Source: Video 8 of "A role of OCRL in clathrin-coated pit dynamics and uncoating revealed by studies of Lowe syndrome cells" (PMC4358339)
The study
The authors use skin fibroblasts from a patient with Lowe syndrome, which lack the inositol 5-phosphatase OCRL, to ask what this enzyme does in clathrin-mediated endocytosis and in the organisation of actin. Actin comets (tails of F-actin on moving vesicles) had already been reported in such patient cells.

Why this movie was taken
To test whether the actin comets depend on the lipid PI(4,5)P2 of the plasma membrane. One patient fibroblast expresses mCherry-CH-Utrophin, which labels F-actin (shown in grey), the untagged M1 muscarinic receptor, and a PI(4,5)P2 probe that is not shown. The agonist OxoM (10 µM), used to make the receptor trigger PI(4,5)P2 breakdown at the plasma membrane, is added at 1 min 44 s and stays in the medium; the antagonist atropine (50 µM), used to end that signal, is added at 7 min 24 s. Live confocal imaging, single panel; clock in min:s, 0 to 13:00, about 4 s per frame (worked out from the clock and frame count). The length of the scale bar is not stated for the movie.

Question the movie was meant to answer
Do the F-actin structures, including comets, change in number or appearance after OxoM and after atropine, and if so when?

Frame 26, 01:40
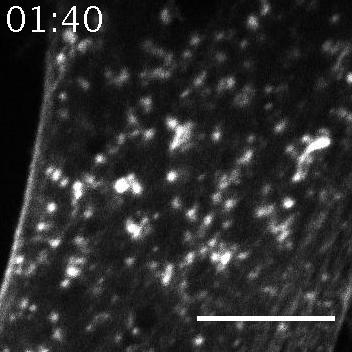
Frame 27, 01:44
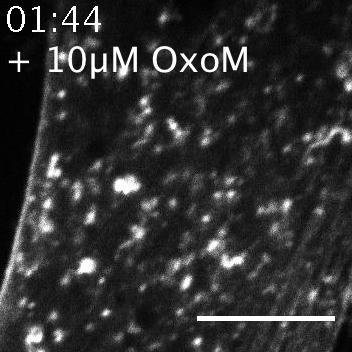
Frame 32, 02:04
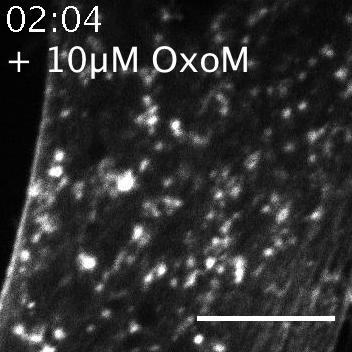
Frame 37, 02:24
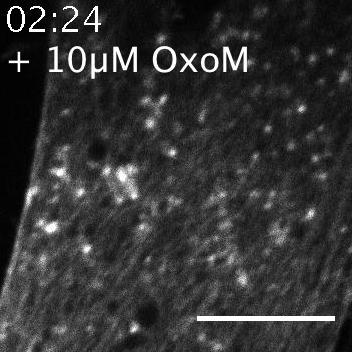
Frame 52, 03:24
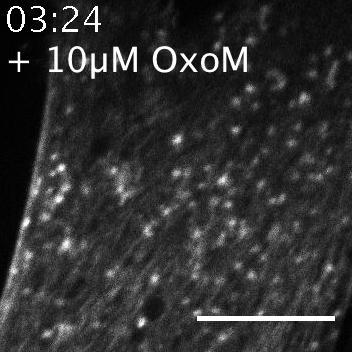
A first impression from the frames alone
Delayed, near-synchronous actin reset: patches and edge lose F-actin while fine parallel cytoplasmic filaments appear. Seen: patches stay near baseline for about half a minute of clock time after OxoM, then collapse within about 20 s. In the same frames the cytoplasm fills with haze and fine aligned filaments and the edge bundle dims; all of this then reverses. Established: calcium-driven actin resets through INF2 have this kind of time course in other cells, and Gq should raise calcium. Inference: the first loss is not simply starvation of N-WASP of PI(4,5)P2 but a calcium-like switch, which would mean the classic OxoM test of lipid dependence contains a separate actin response. The filaments run along the cell's long axis, so assembly may be templated by existing bundles. A rival reading is that Utrophin probe released from patches decorates filaments that were already there, although the dimming edge bundle argues against simple probe release.

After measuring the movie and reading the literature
Calcium-linked actin reset, already in the paper
In the one cell filmed, bright actin patches collapse within about 16 seconds shortly after the drug while haze and fine parallel fibres appear between them, an event the authors already reported and tied to a calcium spike; whether any of the fibres are newly built cannot be told.

What cannot be tested here comes first: this cell has no calcium trace, no calcium clamp, no INF2 loss and no independent F-actin stain, so cause and mechanism are inferred.

The event itself is real in the one cell filmed. The actin patches hold steady after OxoM until frame 35, then lose half their contrast within about 16 seconds while the signal between them rises by almost half in step. Background stays constant and the left edge keeps its position and relative sharpness, so display scaling and a focus jump are unlikely. That edge dims by about a third and recovers, but the right-hand bundle does not dim, so the whole-edge claim is only half right. None of three undrugged movies shows such an event; no other movie uses OxoM.

The half-minute delay is not secure biology. About 19 seconds may be missing from the clock at drug addition, and the paper's averaged curve drops within about 25 seconds.

Parallel fibres are visible at the peak, but evidence that they are new is weak. Their oriented signal rises about 1.5-fold over the earlier mean, barely beyond its earlier range, and falls when corrected for brightness. Existing fibres picking up released probe would do this. The paper shows fibres before, during and after OxoM, and fibres before and after comets are removed by CK-666 without OxoM. In favour of new fibres, texture across the switch matches less well than at equal intervals elsewhere (0.29 against 0.50-0.59), though lost patch remnants may contribute.

The main inference, a calcium-linked switch distinct from lipid starvation, is well supported but is the authors' own. They write that the calcium rise led to massive transient depolymerization and a sharp increase in diffuse reporter signal, with comets returning as calcium fell; the video legend says the same, and Figure 6 plots calcium and comet number, the latter over five experiments. They separate this from the slow later loss attributed to lipid depletion. The nearest outside paper describes a general calcium-mediated actin reset with INF2-driven assembly at the ER, also after GPCR ligands, with stress fibres much less affected.

What is left is small: the rise called diffuse also contains fibres, as the authors' own Figure 6B shows. Probe decorating existing fibres is the likelier account. Phalloidin at the peak, with and without INF2, would settle it.

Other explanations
1. Probe released from patches decorating existing fibres (now the leading account of the fibres, about 0.65). For: normalised oriented signal falls at the peak; same axis before the drug; fibres are visible before, during and after OxoM in Fig 6 suppl 1; when CK-666 removes comets in another patient cell, parallel fibres and grey background remain and fibres were there before (Fig 5 suppl 1C,D). Against: low correlation with pre-drug texture. Mass balance (gain 16.5 v loss 9.9 per pixel) does not decide, because of saturation and out-of-plane probe; left-edge dimming does not decide, because lost edge actin also frees probe. The CK-666 cell keeps dark edges, so loss of Arp2/3 activity alone does not reproduce the left-edge dimming.
2. PI(4,5)P2 starvation causing the first loss: about 0.05. Against: patches recover while OxoM stays, then decline slowly.
3. Focus or contraction: about 0.03. Against: constant edge position and relative sharpness, repeats in figures. The left edge does shift 3-7 px later, from frame 56. No z-stack exists.
4. Bleaching or display scaling: excluded by constant background and later recovery.
5. The delay as a biological lag: not established (mean Fig 6D falls within about 25 s).

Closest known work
PMC4358339 (source, opened): same event and same calcium explanation; it differs only in calling the rise diffuse.
PMC5140269 (Wales 2016, opened, passages; nearest outside paper): calcium-mediated actin reset, cortical loss with INF2-dependent assembly at the ER, reversed in minutes, triggered by GPCR ligands too, stress fibres much less affected. Differs: ER/perinuclear pattern, Lifeact, no vesicle comets or OCRL in the passages read.
PMC6872576 (opened, passages): Gq and calcium drive nuclear actin through INF2.
PMC9558009 and PMC4755738 (abstracts only): NMDA moves F-actin from spines to shaft via INF2; ionomycin puts actin on mitochondria.
Left as new: only that the signal between patches is fibrous as well as diffuse, seen in 1 cell and already visible in the source's figures.

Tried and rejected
Focus, drift, display scaling, repeated frames. Travelling wave: bottom-left earlier by only 1-2 frames, too coarse at 4 s. Mass balance as proof of new F-actin. Later slow loss as a control for probe release: total in-plane signal falls too. 'Doubling' of oriented signal: withdrawn after comparison with the whole pre-collapse range and after normalising for brightness. A check gave no output. Searches for calcium loss of vesicle comets or for an OxoM reinterpretation found nothing closer.

